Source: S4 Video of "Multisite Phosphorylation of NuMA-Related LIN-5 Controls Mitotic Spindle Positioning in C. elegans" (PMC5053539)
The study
LIN-5 (related to mammalian NuMA) belongs to a protein complex at the cell cortex that helps generate pulling forces on microtubules. The authors change single phosphorylated residues of LIN-5 by CRISPR/Cas9 and test what this does to spindle behaviour in early embryos.

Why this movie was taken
It is a representative spindle-severing experiment. A one-cell embryo carries lin-5[S397E], in which serine 397 is replaced by glutamic acid, a potentially phosphomimetic change, and expresses GFP::tubulin (shown in grey), which marks microtubules. A pulsed UV laser (355 nm) is used to cut the spindle midzone at anaphase onset, and the positions of the anterior and posterior spindle poles are tracked as a readout of pulling force. Single panel, spinning disk confocal, 100x objective, 25°C. Anterior is to the left. Frames are 0.5 s apart; 47 frames, about 23 s. No clock or scale bar is printed, and the exact frame of the cut is not stated.

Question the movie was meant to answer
How do the two spindle poles move when the spindle midzone is severed in an embryo with this LIN-5 substitution?

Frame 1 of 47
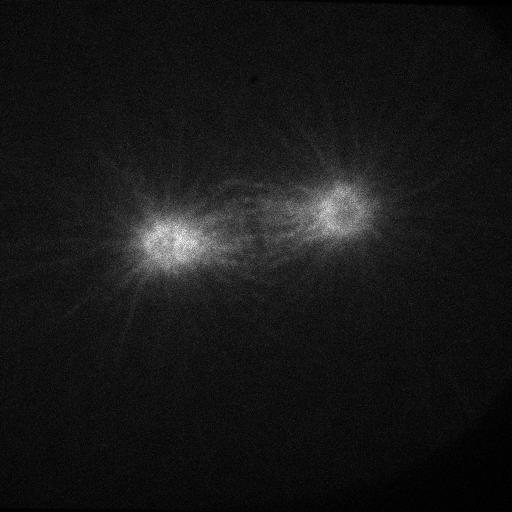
The one-cell embryo has built a bipolar mitotic spindle that is still mechanically whole, so pulling forces on its two poles are opposed by the structure joining them. GFP::tubulin is densest around the two centrosomes, where microtubules are nucleated. Fainter spindle fibres run inward from both, and astral microtubules fan out toward the cortex, some traceable well into the anterior and posterior cytoplasm. A darker, narrow gap crosses the spindle's middle, probably where unlabelled chromosomes exclude tubulin; together with the continuous fibres around it, this fits late metaphase or the very start of anaphase, with no sign yet of a cut.

From other work, Gα, GPR-1/2 and LIN-5 anchor dynein at the cortex, where dynein and shrinking astral microtubules pull on the asters. In wild type the net pull is stronger on the posterior, which displaces the spindle and makes the first division unequal. Cutting the midzone uncouples the poles, so each one's initial speed reports the net force on its own aster. Here the test is whether glutamate at LIN-5 position 397 alters that force. The spindle lies oblique to the anterior-posterior direction, perhaps from early rocking, but one frame shows neither motion nor force.

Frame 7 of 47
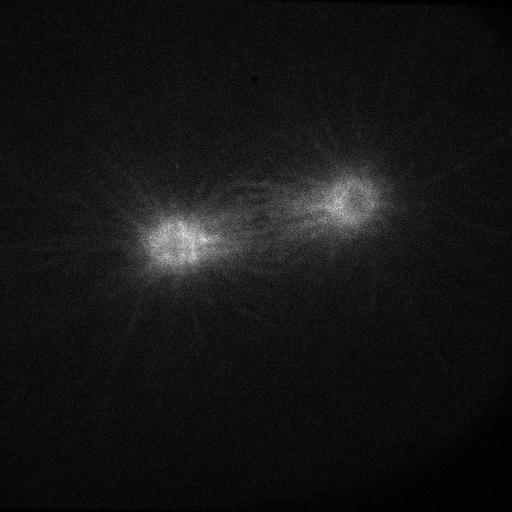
The spindle is still moving as one connected body, and over these 3 s it shifts toward the posterior and tilts further. The posterior pole moves posteriorly and sideways, a little at a time. The anterior pole follows a shorter way in the same direction instead of retreating toward its own cortex, so the spindle lengthens by no more than about 3%. Fibres still bridge the two halves around the darker middle, and neither pole springs outward, so the midzone has probably not been cut.

Because the anterior aster is drawn posteriorly, the linked spindle is probably feeling a net posterior pull at this moment. That would fit the imbalance known from wild type, but a drift of 3 s could also be a passing fluctuation, and it cannot separate the forces on each pole. The sideways swing supports the earlier idea of rocking, in which cortical pullers on opposite sides alternately win, but so far only one direction is visible. The slight lengthening fits the approach to anaphase; without a chromosome marker, its onset is uncertain.

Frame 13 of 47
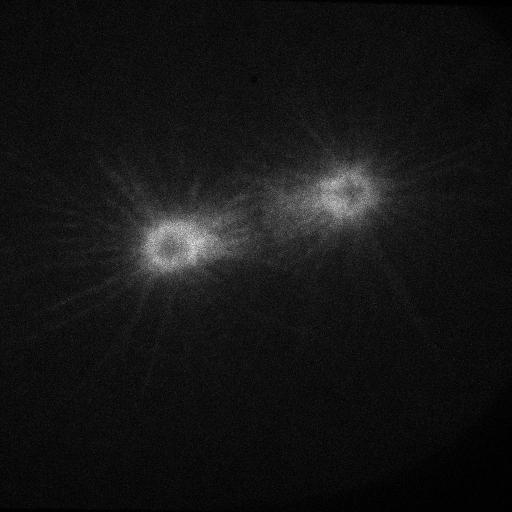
The spindle has stopped travelling posteriorly and begins to slip back anteriorly, while it keeps tilting. Over 3 s the anterior pole edges anteriorly, and the posterior pole swings sideways and slips anteriorly by a little more, so pole-to-pole distance grows by less than 1%. The opposing pulls are therefore still balanced by whatever links the poles, and the persistent sideways swing fits an uneven lateral pull on the posterior aster.

The spindle's appearance changes abruptly in the last half-second step. The arched fibres between the halves become harder to see and a sharper, darker band crosses the middle. In the same step both centrosomes sharpen into clear tubulin rings around darker cores, and new straight astral fibres come into view. Tubulin signal in the bridging region does not fall and neither pole springs outward, so a shift of the focal plane explains this better than a UV cut.

The anterior ring had already been emerging gradually before that step. Long, straight astral microtubules reach from both asters toward the cortex, so the tracks for LIN-5-dependent pulling are in place.

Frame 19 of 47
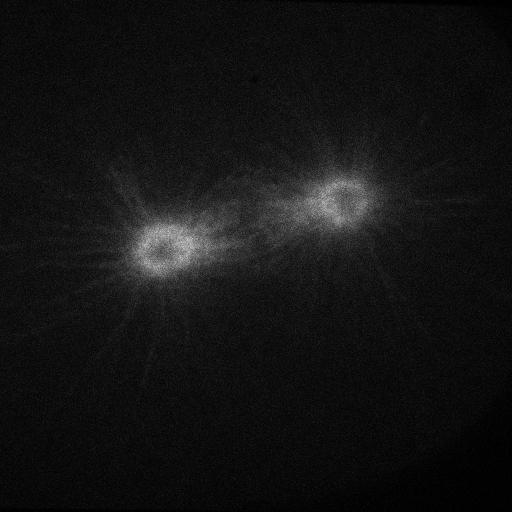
The spindle is still mechanically coupled and now swings back. The posterior pole, which had been moving sideways away from the long axis, turns toward it, gaining most of that distance in the second half of these 3 s, so the tilt eases by about 2° from its peak. Pole-to-pole distance grows by only about 1%. This reversal supports the rocking idea: the lateral pull on the posterior aster has probably shifted to pullers on the opposite side, although recoil of the bent aster or passive drift could contribute.

The spindle also slides anteriorly as a unit, so both poles are now back at, or slightly anterior to, their axial positions at the start of the movie. The earlier posterior shift was therefore a passing excursion and is weak evidence for a lasting posterior pull in this S397E embryo.

Faint arched fibres are visible again alongside the dark middle. The darker band and the sharp rings at both centrosomes persist from frame 13, as expected if the focal plane moved then and stayed there. With no outward spring of either pole, there is still no sign of a cut.

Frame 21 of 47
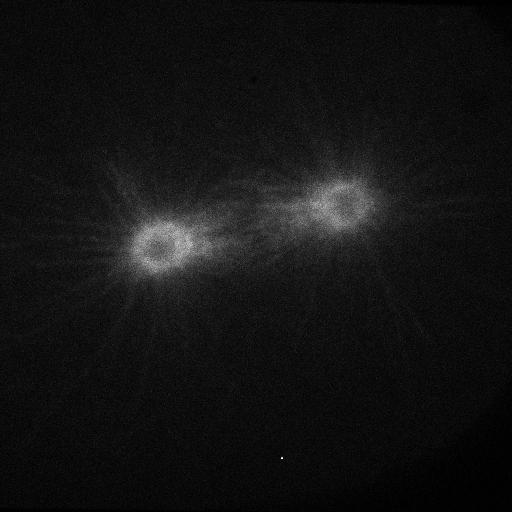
The spindle is still mechanically intact and swings back toward the long axis faster than before. The tilt eases by roughly another 2° in 1 s, about what the previous 3 s produced. The posterior pole keeps moving toward the axis while the anterior pole moves sideways in the opposite direction and slips slightly anteriorly, so the spindle turns about its middle like a linked rod. Pole-to-pole distance stays almost unchanged, so the midzone is still resisting the outward pulls.

This supports rocking: lateral pulling on the posterior aster has probably switched sides. The anterior pole's opposite motion could come from its own cortical pullers or from being levered around by the stiff spindle, which this movement cannot distinguish.

The dark middle looks sharper for one frame and then diffuse again, with faint arched fibres still passing beside it, so there is no convincing cut. The S397E embryo has yet to give its severing readout.

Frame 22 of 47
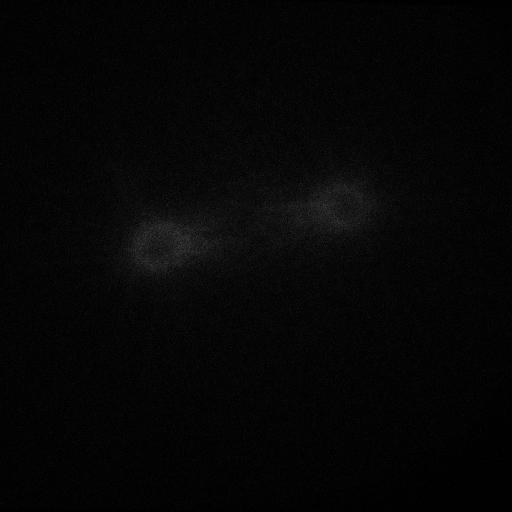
The spindle keeps its form and pole spacing over this half second, with no sign yet that tension has been released. GFP::tubulin signal falls sharply everywhere at once, in both centrosomes, the spindle and the surrounding cytoplasm. Microtubule loss would not explain this, because depolymerised tubulin would stay in the cytoplasm and keep fluorescing. Less excitation or a shortened exposure is far more likely, possibly because imaging was interrupted for the UV pulses, which would make this the best candidate so far for the moment of cutting.

Both centrosomal rings persist within a few pixels of their previous positions, and short spindle fibres still point inward from each. The astral microtubules and midzone bridge are now too faint to judge, so their disappearance is not evidence of severing. If the midzone has just been cut, the cortical pulls should soon drive the poles apart; that separation, rather than the dimming, will be the test in this S397E embryo.

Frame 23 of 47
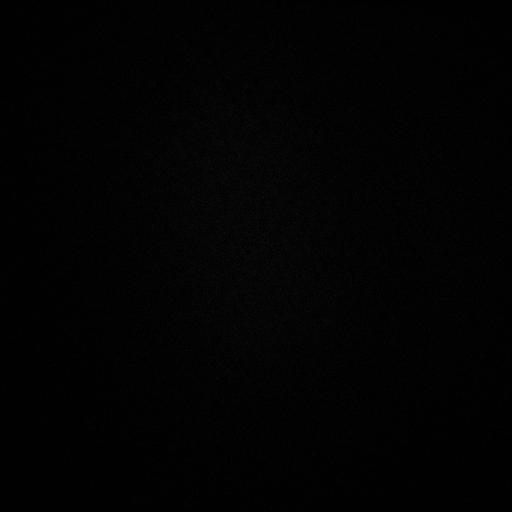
The spindle cannot be followed in this half second, so the S397E embryo has still not given its readout. GFP::tubulin fluorescence is essentially gone, including the cytoplasmic pool and both centrosomal rings, which were still visible 0.5 s earlier. No cell could disassemble its centrosomal microtubules and also destroy its free tubulin that fast, so GFP excitation has almost certainly been interrupted.

What little light remains is a diffuse glow without centrosomes or fibres. It is strongest around the position of the midzone and stretched across the spindle's former axis. UV light scattered during the cut, or faint fluorescence it excites in the embryo, could produce this, which strengthens the case that severing is happening now. The glow is close to the noise, though, and shows no cut microtubules.

If the midzone is being cut, cortical dynein could already be pulling the asters apart unseen. Pole spacing when the signal returns, compared with that in frame 22, will be the first test.

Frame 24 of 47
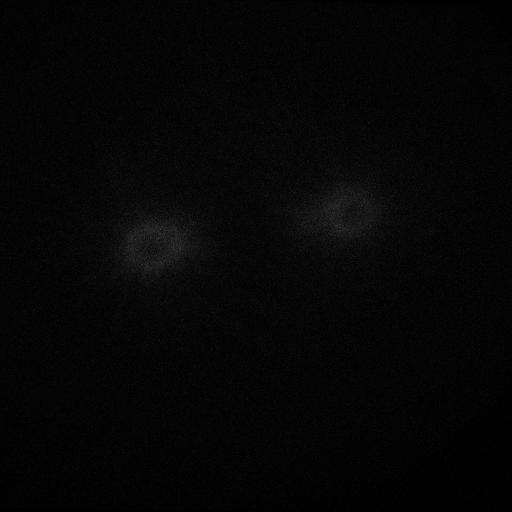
Both asters have begun to recoil: when they reappear, pole-to-pole distance is about 7% greater than in frame 22, a second earlier, whereas it had grown by only about 1% over several seconds before. Along the spindle's length the two poles have moved outward by similar amounts, and the posterior one has also swung toward the long axis by about as much. This is the first mechanical sign that the midzone has given way. The cut happened at an unknown moment in the blackout, so the true initial speeds may be higher than this average.

Both centrosomes have come through intact, and their microtubule-rich rings are visible again with short spindle fibres still pointing inward from each. GFP::tubulin reappearing at both poles within half a second confirms that excitation was interrupted, because centrosomes could hardly disassemble and rebuild such organised arrays that fast. The signal is still very weak, so the light is probably only partly restored.

Between the two blunt half-spindles lies a wide dark gap with no fibres visible across it, as expected of a severed midzone. Faint remnants could still be hidden at this signal level, so sustained outward motion of both asters remains the decisive test in this S397E embryo.

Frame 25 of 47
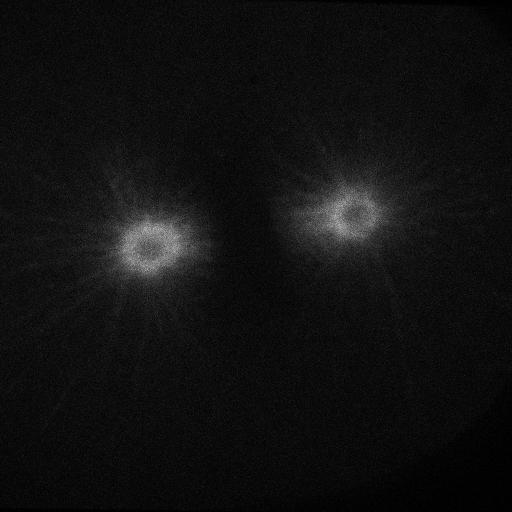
The spindle is severed and recoiling: two separate half-spindles face each other across a gap with no detectable microtubules. As GFP::tubulin signal recovers, fine astral microtubules are visible again around both centrosomes, yet no arched fibres bridge the middle. This weakens the earlier worry that a bridge was merely too dim to see. The gap is also darker than the cytoplasm farther away, and this dark strip extends sideways beyond the spindle, so the UV line has probably bleached GFP there as well. Bleached but intact fibres would be invisible too, so the stronger evidence for a mechanical cut is that the poles are separating.

Pole spacing grows by a further 2% or more in this half second, making about 9% since the last frame before the blackout, with the anterior pole edging anteriorly and the posterior one posteriorly. So far the two have moved outward along the axis by about the same distance, so no posterior bias has appeared yet, though the posterior aster has also swung toward the long axis. Both asters keep the astral microtubules through which cortical dynein can pull. It is too early to compare the forces on the two poles in this S397E embryo.

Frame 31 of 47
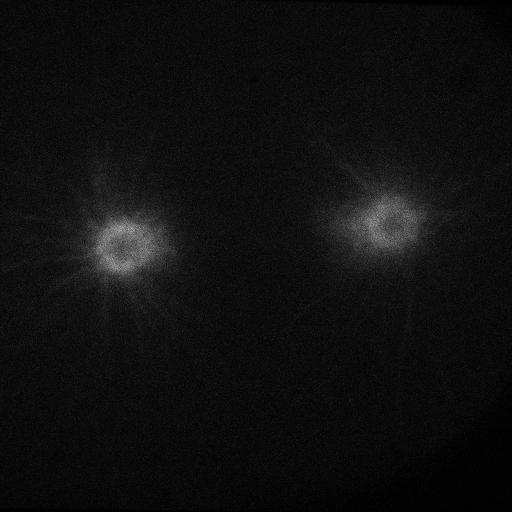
The severed spindle gives its readout: each aster is now pulled toward its own end of the embryo. Pole-to-pole distance grows by about 30% in 3 s, compared with about 1% in a similar interval before the blackout, while no fibres reappear across the widening gap. That settles the doubt left by bleaching, since intact but bleached fibres should still have held the poles together. The gap is no longer clearly darker than the nearby cytoplasm, probably because free GFP::tubulin has diffused in.

The posterior pole travels roughly a quarter to a third farther than the anterior one and stays the faster of the two through both halves of the interval, so a posterior bias has now appeared. It also drifts back toward the long axis, so the lateral swing continues, although it weakens in the second half.

Cortical dynein pulling on astral microtubules probably drives this, so S397E retains substantial, posteriorly biased pulling. Whether the force is altered requires wild-type speeds.

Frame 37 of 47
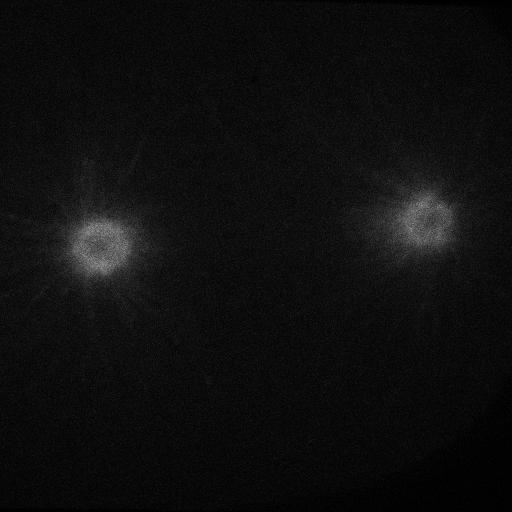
The two freed asters are still being pulled toward opposite ends of the embryo, but less evenly than before. Pole-to-pole distance grows by about another 22% over 3 s. The posterior pole keeps roughly its earlier average pace while the anterior one slows by about a quarter, so the posterior pole travels nearly twice as far and the posterior bias widens. Within the interval, however, the posterior pole is fastest in the first half and already slowing in the second. Probably more cortical dynein is engaged posteriorly, although rising resistance on the anterior aster, or anterior microtubules pushing against the cortex, could add to the difference.

The posterior pole's lateral swing comes to a halt about halfway through and then reverses, carrying the aster sideways away from the long axis again. With no spindle linking it to the other pole, this turn probably reflects a change in which lateral pullers are winning on the posterior aster itself.

The anterior tubulin ring keeps its size and stays round, while the posterior one looks more angular. Cortical forces can deform centrosomes late in mitosis [PMC7147112], but focus and noise could also explain a brief irregularity. Astral fibres look fainter, probably from bleaching or focus, since motion continues.

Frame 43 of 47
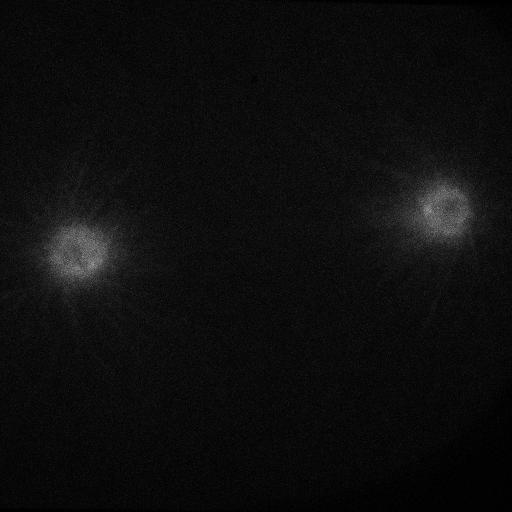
The two freed asters are still moving apart, but the recoil is fading and its posterior bias has disappeared. Pole-to-pole distance grows about 13% over 3 s, down from 22%. The posterior pole slows progressively to roughly half its earlier pace, while the anterior pole largely keeps its speed, so both travel about the same distance. As the posterior aster nears its cortex, microtubule pushing and a changing angle of cortical pull probably offset dynein. Late speeds therefore reflect aster position as well as force, so the early recoil remains the better readout for S397E.

The posterior pole's new sideways swing, away from the long axis, strengthens, and the anterior pole drifts about half as far or more the opposite way. With the midzone cut, levering by a stiff spindle no longer explains this, so each aster probably feels its own lateral pull. Long microtubules still leave both asters, including one extending sideways from the posterior centrosome.

The posterior tubulin ring is rounder again, which weakens the earlier suggestion of sustained centrosome stretching. The anterior ring's dark core is instead filling in, perhaps because that centrosome is leaving the focal plane.

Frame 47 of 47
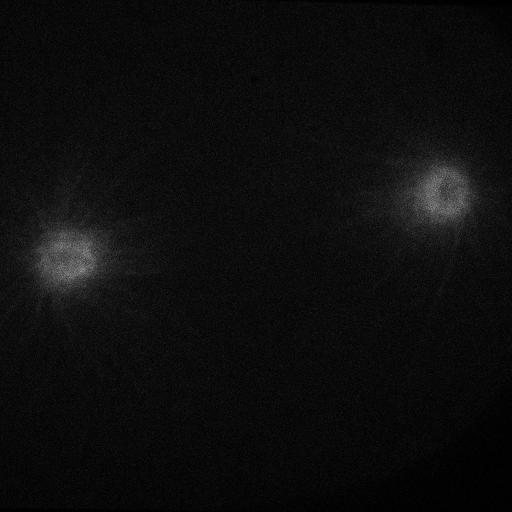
The axial recoil is spent at the posterior pole, but that aster has not stopped being pulled. Over these 2 s it makes no net posterior progress, yet it moves sideways faster than before, away from the long axis. Its axial forces now seem close to balance, probably because microtubule pushing and shorter reach to the posterior cortex offset dynein, while lateral pullers remain unequal. The anterior aster still moves anteriorly, more slowly than before, and drifts sideways in the opposite direction about a third as far, so the poles separate only about 3 to 4% further, at less than half the earlier rate. Without a midzone between them, these opposed swings again point to separate lateral forces on each aster. Fine microtubules still leave both centrosomes. The anterior tubulin ring has lost most of its dark core, which a focus change could explain, while the posterior ring stays clear.

This S397E embryo therefore ends with two widely separated asters and no visible bridge. Its early recoil showed strong pulling with a posterior bias, so this substitution does not abolish cortical force. Whether it strengthens or weakens it needs peak speeds from many embryos beside wild type.

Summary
In the one-cell embryo, the LIN-5 complex is known to anchor dynein at the cortex, where it pulls on astral microtubules. The midzone resists these opposed pulls. From 0 to 10 s (frames 1–21) the S397E spindle behaves as one linked body. It shifts posteriorly and tilts, then slides back to about its starting axial position and swings back, with little change in pole spacing.

GFP::tubulin signal drops at 10.5 s and vanishes at 11 s (frames 22–23), probably because imaging is interrupted for the UV pulses. By 12 s two half-spindles face a gap without detectable fibres.

Recoil is already under way when the poles reappear. Pole spacing is about 7% greater in frame 24 than in frame 22, and about 9% greater in frame 25. It then grows by another 30% by frame 31.

The asters keep separating until 23 s, ending about twice as far apart as before the cut. Posterior movement leads from 12 to 18 s, then slows progressively, while the anterior aster catches up.

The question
After severing, both poles move promptly and persistently toward their own ends of the embryo (frames 24–47), whereas spacing had grown by only about 2% in frames 13–21. The two poles move outward about equally across the blackout. The posterior pole goes a quarter to a third farther from 12 to 15 s and nearly twice as far from 15 to 18 s, but total axial travel to the end is about equal. The posterior bias is therefore real but transient here.

The movie answers how the poles move clearly in direction and partly in speed, because the exact moment of the cut is hidden by the blackout. It shows that S397E permits strong cortical pulling. In the companion control movie, the poles reach similar peak speeds, if the magnification is the same, with the posterior pole again faster. One embryo of each cannot show whether force is raised or lowered; that needs matched groups.

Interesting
1. The freed asters swing sideways in opposite directions late on (frames 37–47), and the posterior one reverses its swing after the cut, at about frame 33. Each probably feels its own lateral pull, so rocking may not need a linked spindle. I am confident of the motion but not of the cause. Longer tracking after cuts, with and without GPR-1/2 depletion, would test it.

2. The posterior pole loses axial progress while its sideways motion speeds up (frames 43–47). Microtubule pushing or pulling geometry near the cortex may balance its axial pull. The slowing is clear, but the mechanism is a guess. Imaging microtubule ends with EBP-2 alongside a membrane marker, or cutting astral fibres on one side, could separate these.

3. Neither centrosome breaks up during the recoil. The posterior tubulin ring keeps roughly its size to the end, while the anterior ring's dark core fades after about frame 40, perhaps by leaving the focal plane. Other work finds that the centrosome scaffold weakens at anaphase onset but is normally deformed and fractured by pulling only in telophase [PMC7147112]. Z-stacks with a pericentriolar marker such as SPD-5 would show whether the scaffold deforms here, and weakening that scaffold would test its role.

